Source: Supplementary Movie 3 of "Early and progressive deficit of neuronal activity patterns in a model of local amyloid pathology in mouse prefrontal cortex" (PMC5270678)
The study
The authors inject a viral vector (AAV-hAPP-SLA), carrying human amyloid precursor protein with three Alzheimer's-linked mutations, into the prefrontal cortex of adult mice, and examine glia, pathology and neuronal activity over time.

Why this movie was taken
It is part of the description of microglia in this model; sham mice without the APP vector were filmed for comparison. A CX3CR1-GFP+/- mouse, whose microglia are labelled with GFP (green), received AAV-hAPP-SLA mixed with a tdTomato vector in the prelimbic cortex; only green is visible in the frames supplied. About four weeks later it was imaged by two-photon microscopy through a cranial window under light isoflurane. Single panel, no printed clock or scale bar. The methods give one frame per 10 s for 10 min (60 frames; this file has 56) and a field of about 163 µm for the analysed images, probably also this one.

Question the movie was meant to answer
What shape do the microglia and their processes have in a mouse given the APP vector, and how do they behave over minutes?

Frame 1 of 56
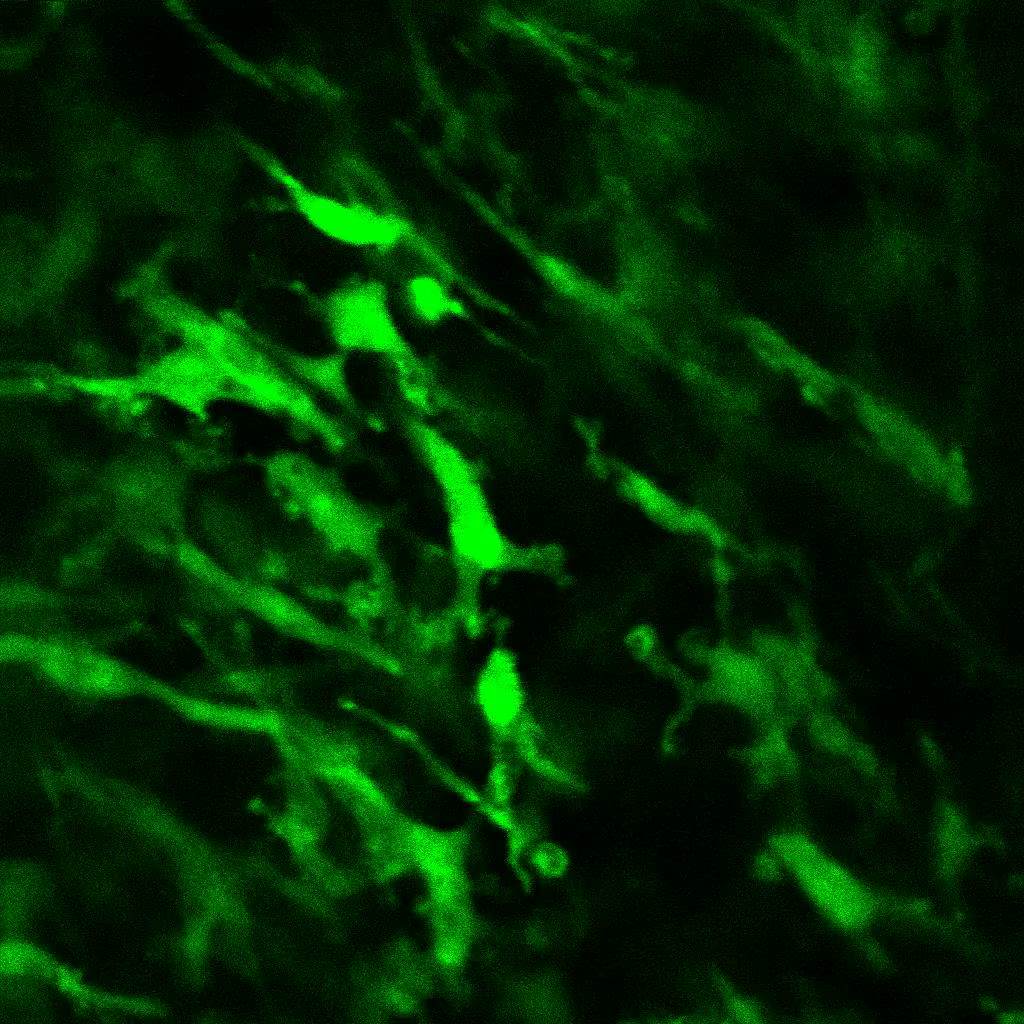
The labelled cells are microglia, the brain's resident macrophages, which express GFP from the fractalkine-receptor (CX3CR1) locus; infiltrating monocytes and macrophages can use the same promoter, so some cells here could be blood-derived. In healthy cortex, each microglial cell keeps a small soma in its own territory and continually extends and retracts fine, branched processes, driven by actin and steered partly by purinergic signals, sampling synapses and clearing debris. Here, about four weeks of mutant human APP expression in prelimbic neurons may have exposed them to APP fragments, amyloid-β and stressed neurites, and the film asks how their form and minute-scale motility have changed.

The population already looks reactive: cells are crowded, with thickened bodies and stout, sparsely branched processes. The paper's sham mouse instead shows small, spaced somata with delicate arbors, its labelled profiles about 1.3 µm wide at the median against about 2 µm here, if both fields are 163 µm. The authors call the APP-exposed cells amoeboid, yet many here are elongated and roughly parallel, resembling the rod microglia that line up along axons and dendrites after brain injury [PMC3526458]. Several processes end in bulbs or rings, up to about 5 µm across, which could be phagocytic cups or vacuoles, although the cargo is unlabelled. Dark, rounded spaces bordered by microglia probably hold unlabelled cells or vessels. One frame cannot show motility. The sham mouse lacked the APP vector, so injection injury or vector expression could still contribute, as AAV transgene expression alone can cause gliosis [PMC10944330].

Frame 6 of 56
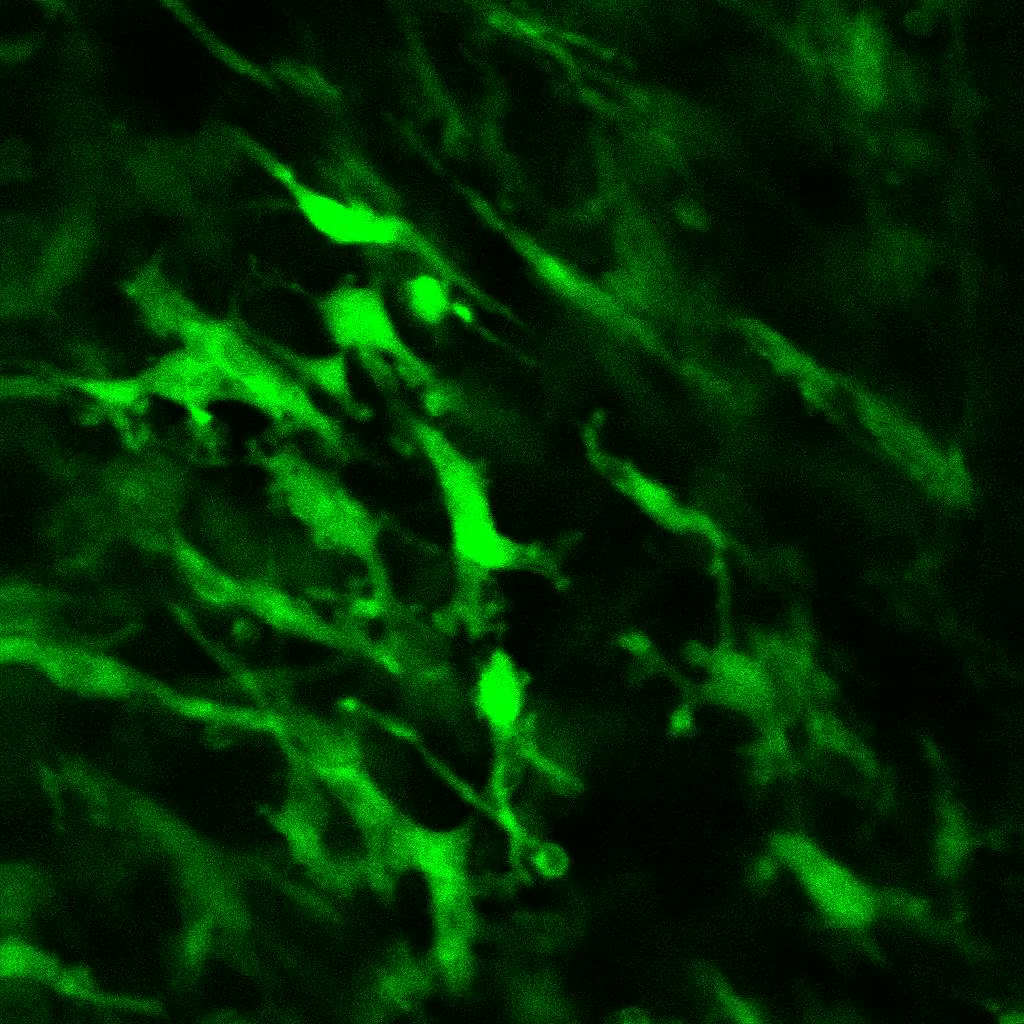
The microglia hold their cell bodies in place while remodelling their process tips, so this reactive population is far from immobile. Over about 50 s at the stated frame rate, the somata and thick trunks barely move. The large cell beside the dark spaces, however, puts out short, knobbed protrusions along its lower edge, and the branched cell's hooked process gathers into a rounded bulb while the ring on its neighbouring branch collapses into a compact knob. The elongated cell nearby also reshapes its forked tip into a single blunt end.

Such quick, local change probably reflects actin assembly and retraction at the tips, while the trunks are stabilised by other cytoskeleton. The collapsing ring suggests a transient ruffle or cup, possibly macropinocytic, rather than a settled phagosome; the ring near the lower process junction persists and fits a vacuole or held cargo better. A slight focal shift could explain some newly visible features, including a thin straight process among the parallel cells.

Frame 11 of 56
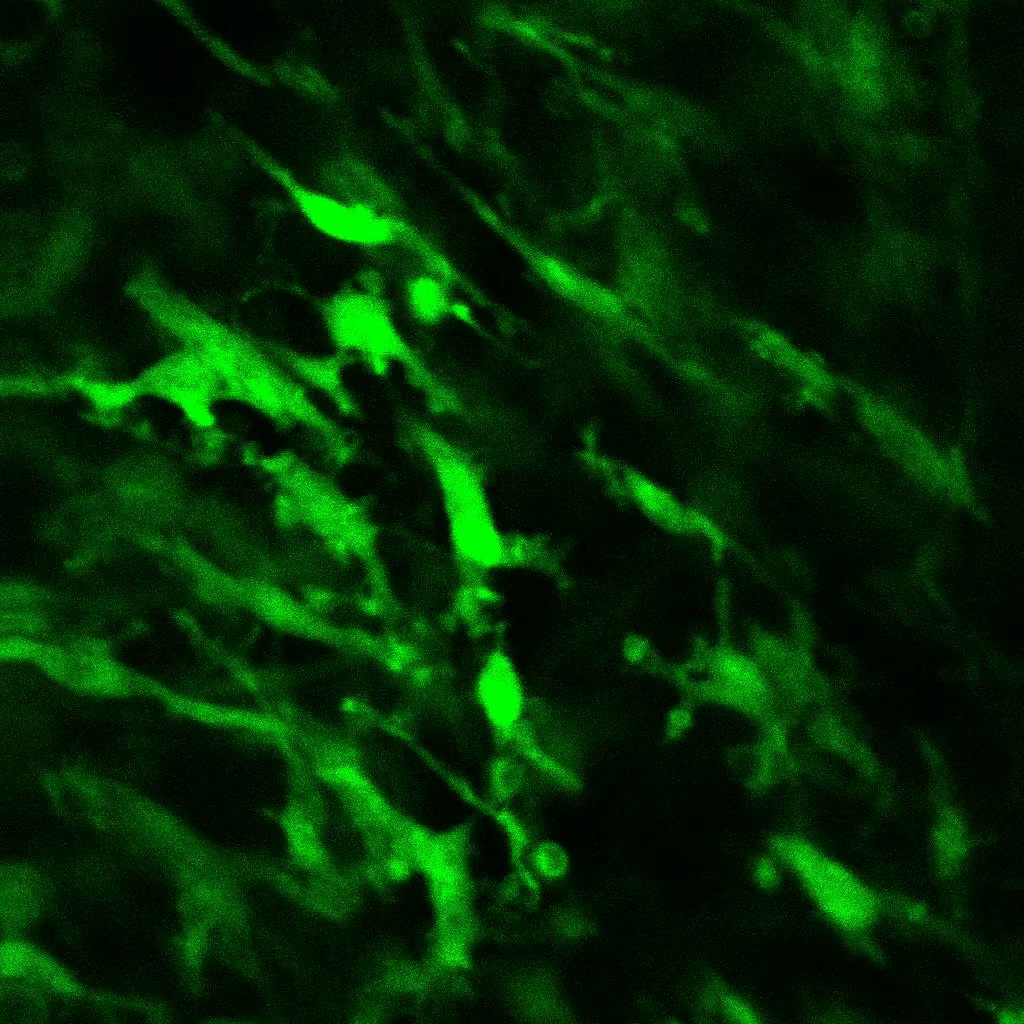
The microglia keep cycling their tips between compact knobs and hollow, rounded ends while their somata stay anchored. On the branched cell, the two knobbed tips have rounded up again, with darker centres, so the ring that collapsed earlier was one phase of a repeating behaviour. This fits ruffles or cups that open and close through local actin turnover and may take up fluid or debris, though no cargo can be seen entering.

The spindle-shaped cell develops a new hollow ring along its lower process late in the interval, whereas the ring at the process junction just below it persists, still favouring a longer-lived vacuole or held cargo. Meanwhile the large cell draws in some of its ragged lower fringe, leaving smoother arches around the dark spaces and a stout foot between them, and the elongated cell below it grows a knobbier border. Extension and retraction thus coexist among neighbours, with no common direction, which argues against one strong local attractant over this minute.

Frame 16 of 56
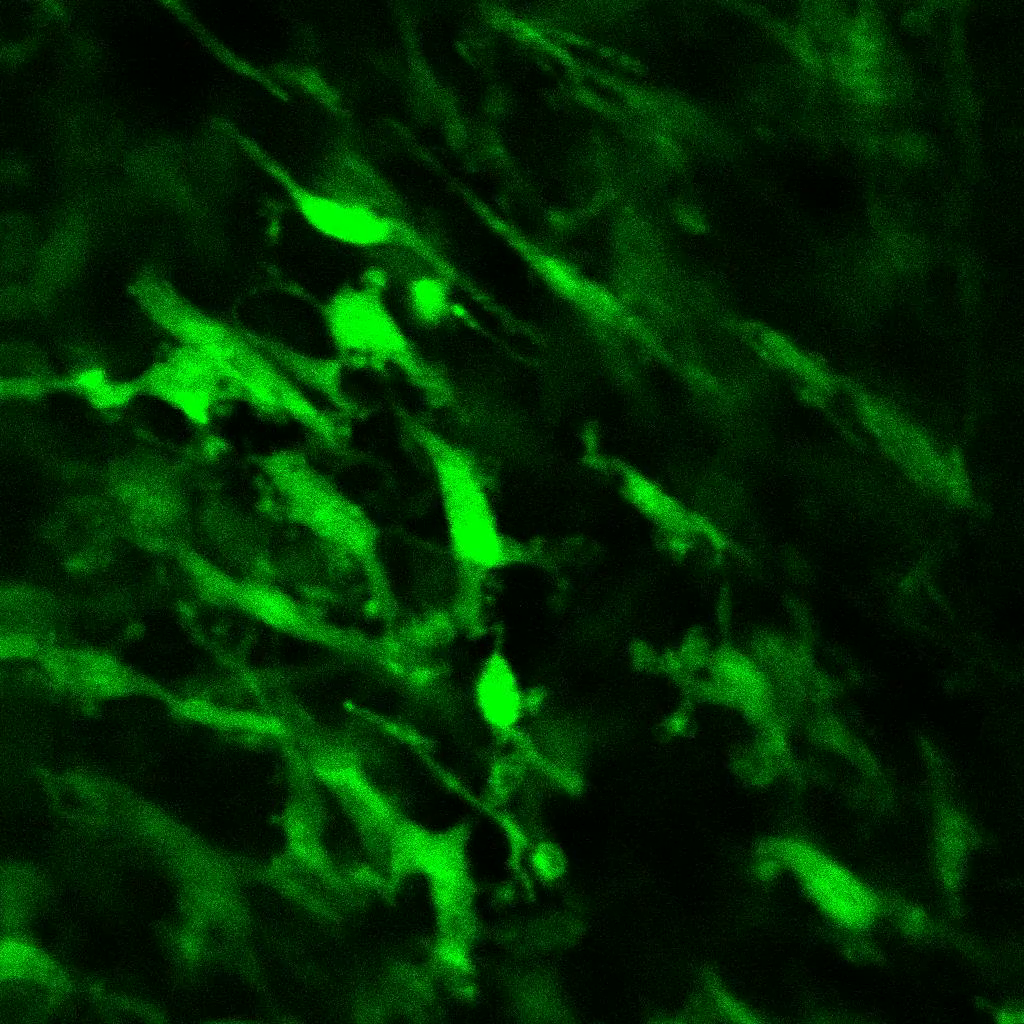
The microglia turn over their surface protrusions within tens of seconds while the cell bodies stay put. The upright elongated cell raises a faint, hollow membrane fold on its upper flank about 10–20 s into the interval and has nearly lost it by the end. Meanwhile its knobbed lower end narrows into a tapered foot with short spikes. The elongated cell beneath the large cell trades the knobs at its near end for a beaded fold along its lower flank, and the large cell's outer process gathers a bright, compact knob in the last 10–20 s, so membrane activity moves from site to site rather than stopping.

On the branched cell, a new lobe rises between the rounded left tip and the soma, giving that side a many-lobed look, while the lower tip lengthens, opens into a ring and then compacts. Such changes fit actin-driven ruffles that fold back or collapse, probably sampling fluid or debris, although uptake remains unseen. In contrast, the ring at the process junction survives throughout, strengthening the case for a vacuole or held cargo. The bulb beside the lower right cell becomes continuous with its hooked end, suggesting it was that cell's own process tip.

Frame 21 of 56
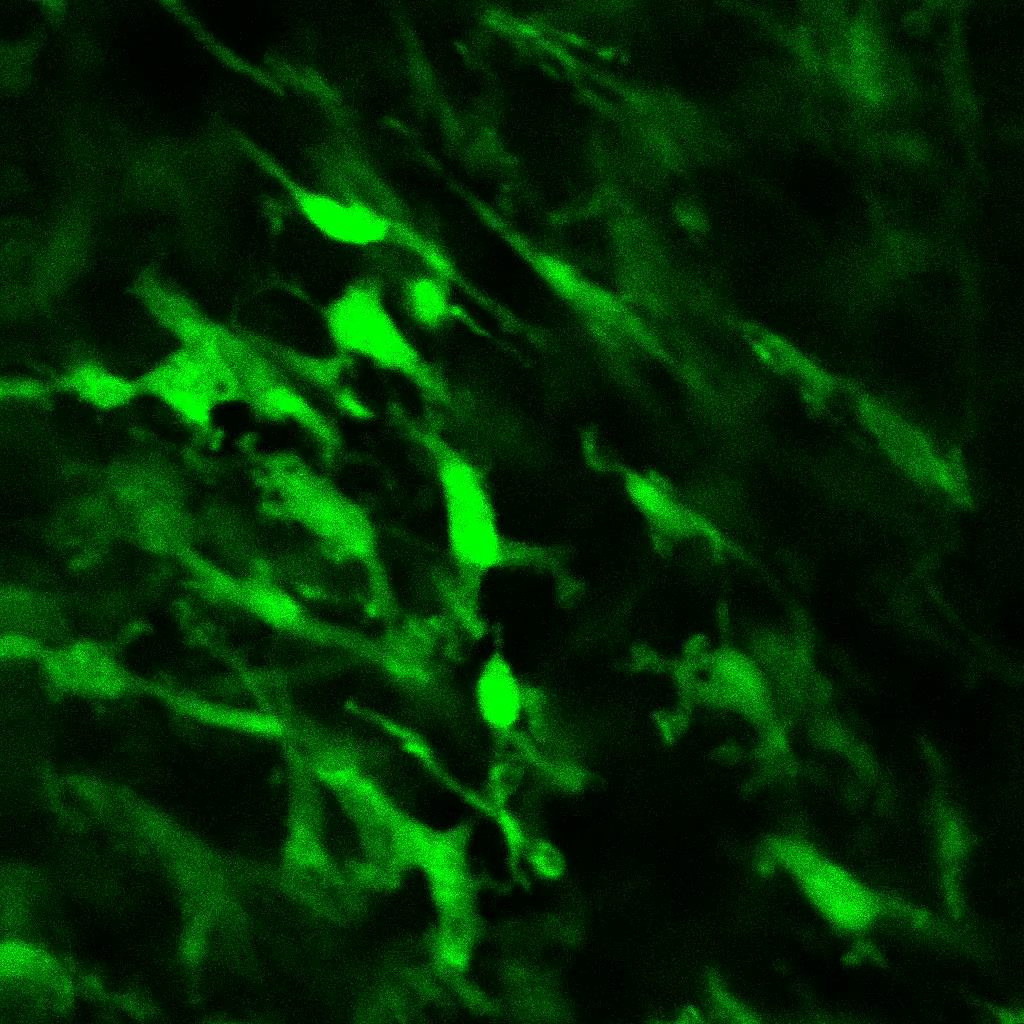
The microglia shift their surface activity from site to site while their somata and trunks stay anchored. The upright elongated cell consolidates its side process into a thin arm with a forked foot, now reaching about 14 µm from the soma and curving along the dark space below it, so not all protrusions collapse within a minute. The lower right cell also sharpens a short splayed foot, whereas the rounded cell above loses its apical knob and ragged lower fringe. Local actin assembly, with membrane drawn back elsewhere, would explain this mixture.

The branched cell's left lobes thin around a small dark pocket beside its soma, and its lower tip flattens into a fork. A dark spot about 2 µm across also stays in place in the large cell's body, where it has been visible since the first frame; a vacuole formed by uptake is likelier than a gap between moving folds, though neither is proven. The ring at the process junction persists, again unlike the changing tips. A swelling forms along the adjacent thin process but stays in place, about 13 µm from its free tip, giving no evidence of transport.

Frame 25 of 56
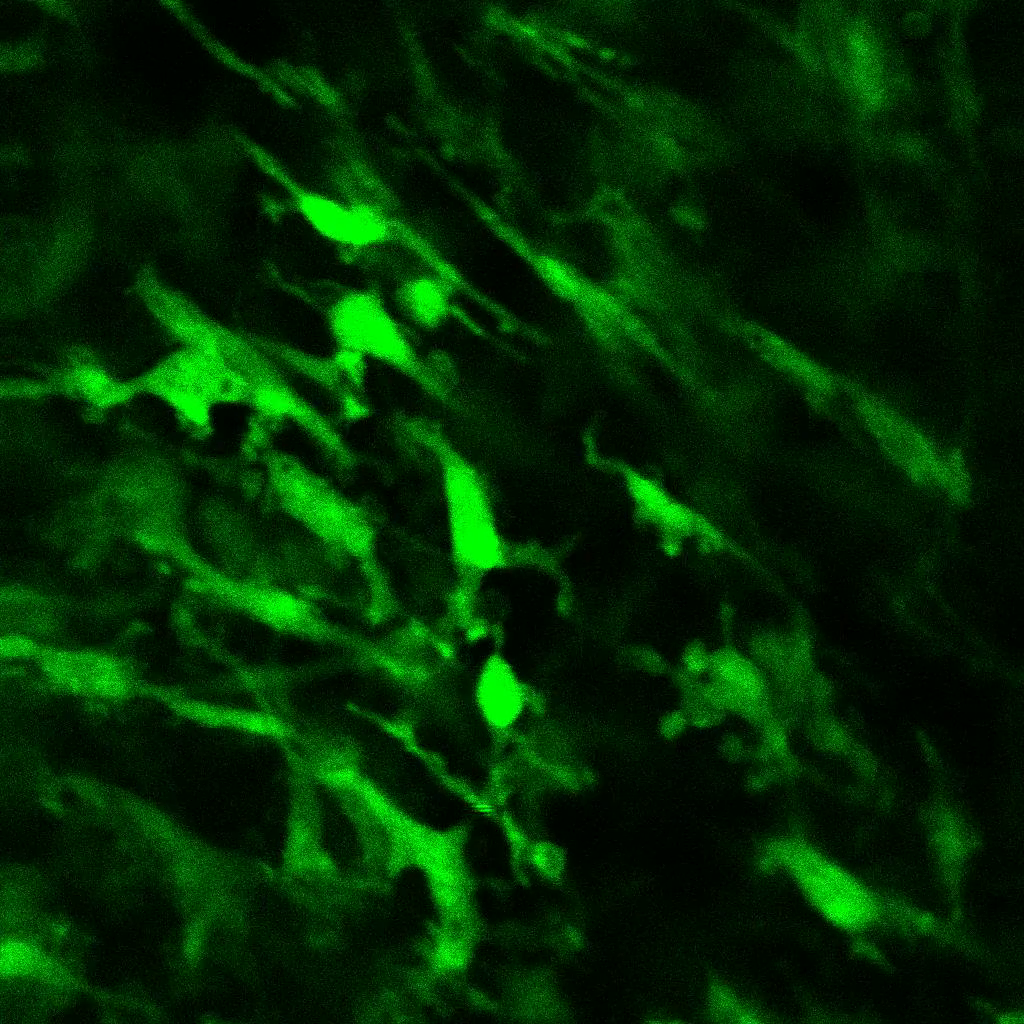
The microglia are now building contacts as well as cycling their tips. Over about 40 s, the large cell's right-hand arm, which ended short of a separate bright fragment below the neighbouring cell, gains thin strands, then a looped fold, and finally a compact bridge to it. The fragment may be part of the same process briefly out of focus, or a neighbour's tip; fusion or engulfment cannot be judged. The neighbouring cell also bulges a rounded, hollow lobe from its lower flank late in the interval, probably another ruffle or cup.

The upright cell's side arm lasts, bending further around the dark space, so it may be following an unlabelled surface. In contrast, the lower right cell's splayed foot narrows and the branched cell's lower fork rounds into a knob, showing continued local turnover. A dark spot in the large cell's body persists, favouring a vacuole over a passing fold. The ring at the process junction fills in, weakening the earlier vacuole reading, although a small focal shift could hide its centre.

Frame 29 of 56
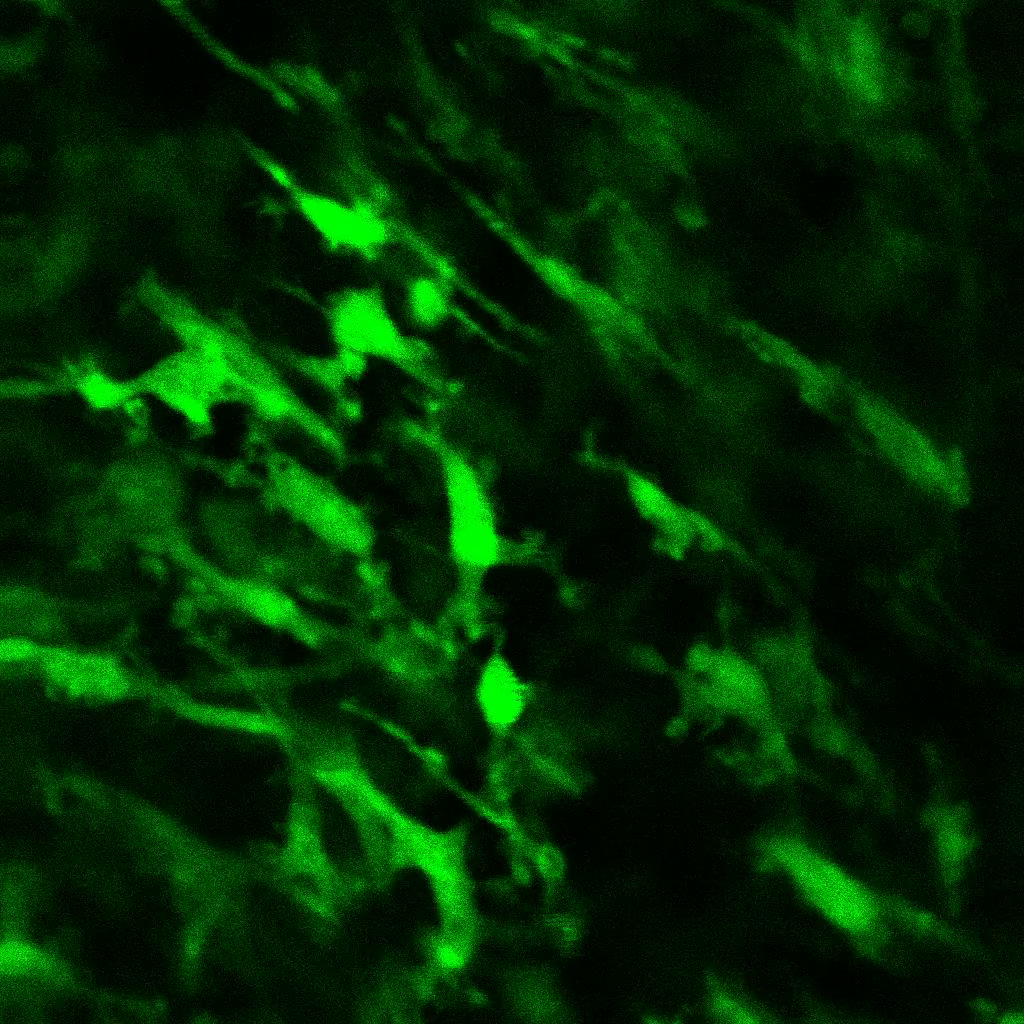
The microglia shift from rounded lobes toward finer, more fringed edges at several sites, with somata still anchored. The knob at the large cell's outer left end sprouts a crown of short spikes from about 20 s onward, and a small looped protrusion forms beneath it in the last 10–20 s. Such spikes fit actin-bundled filopodia, which in other work let microglia survey locally at finer scale than whole-process movement.

The compact bridge built a minute ago beneath the neighbouring cell thins and parts within about 20–30 s, leaving two separate blobs, so that contact was brief. The neighbouring cell's hollow lobe vanishes within about 20 s, and a frayed, beaded foot then extends from that flank, so the lobe behaved like a transient ruffle. The upright cell's side arm thins into a bushy stub and a separate-looking tip; this weakens my earlier idea that it was stably following a surface, though part may have left the focal plane. The branched cell also draws in its left lobes, closing much of their pocket. The large cell's dark spot dims but stays in place, so the vacuole reading still stands.

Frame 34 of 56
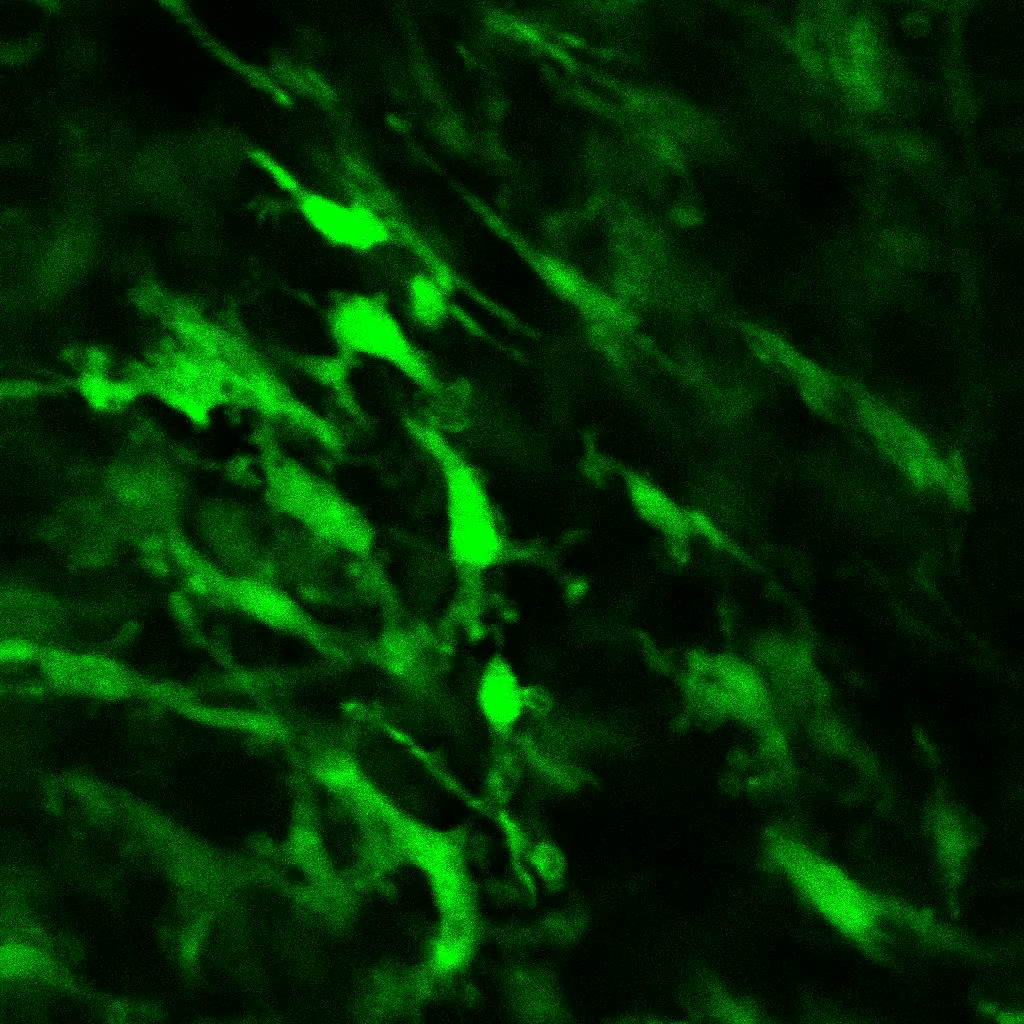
The microglia swing back from spikes and beads to hollow, rounded lobes, and several cells do so within the same 50 s while their somata stay anchored. The spindle-shaped cell shows the sequence at one site: within 10–20 s it throws out a straight, filopodium-like spike about 6 µm long, which broadens into a fold and, in the last 10–20 s, becomes a thin-walled lobe about 5 µm across. The large cell's neighbour turns its frayed foot into loops within about 10–20 s, which then swell into a cluster of thin-walled lobes next to the upright cell's apical tip, and the large cell's spiky knob becomes lobed. Filopodia and ruffles therefore seem to be alternating local actin states, probably serving sampling or fluid uptake, though no closed vesicle is seen moving inward.

The ring at the process junction is clear again, so its earlier filling-in did not mark its loss and a longer-lived vacuole or held cargo regains support. The swelling on the adjacent thin process flattens as a loop forms at its far tip, but no travelling bulge links the two. The long, parallel rod-like cells change little.

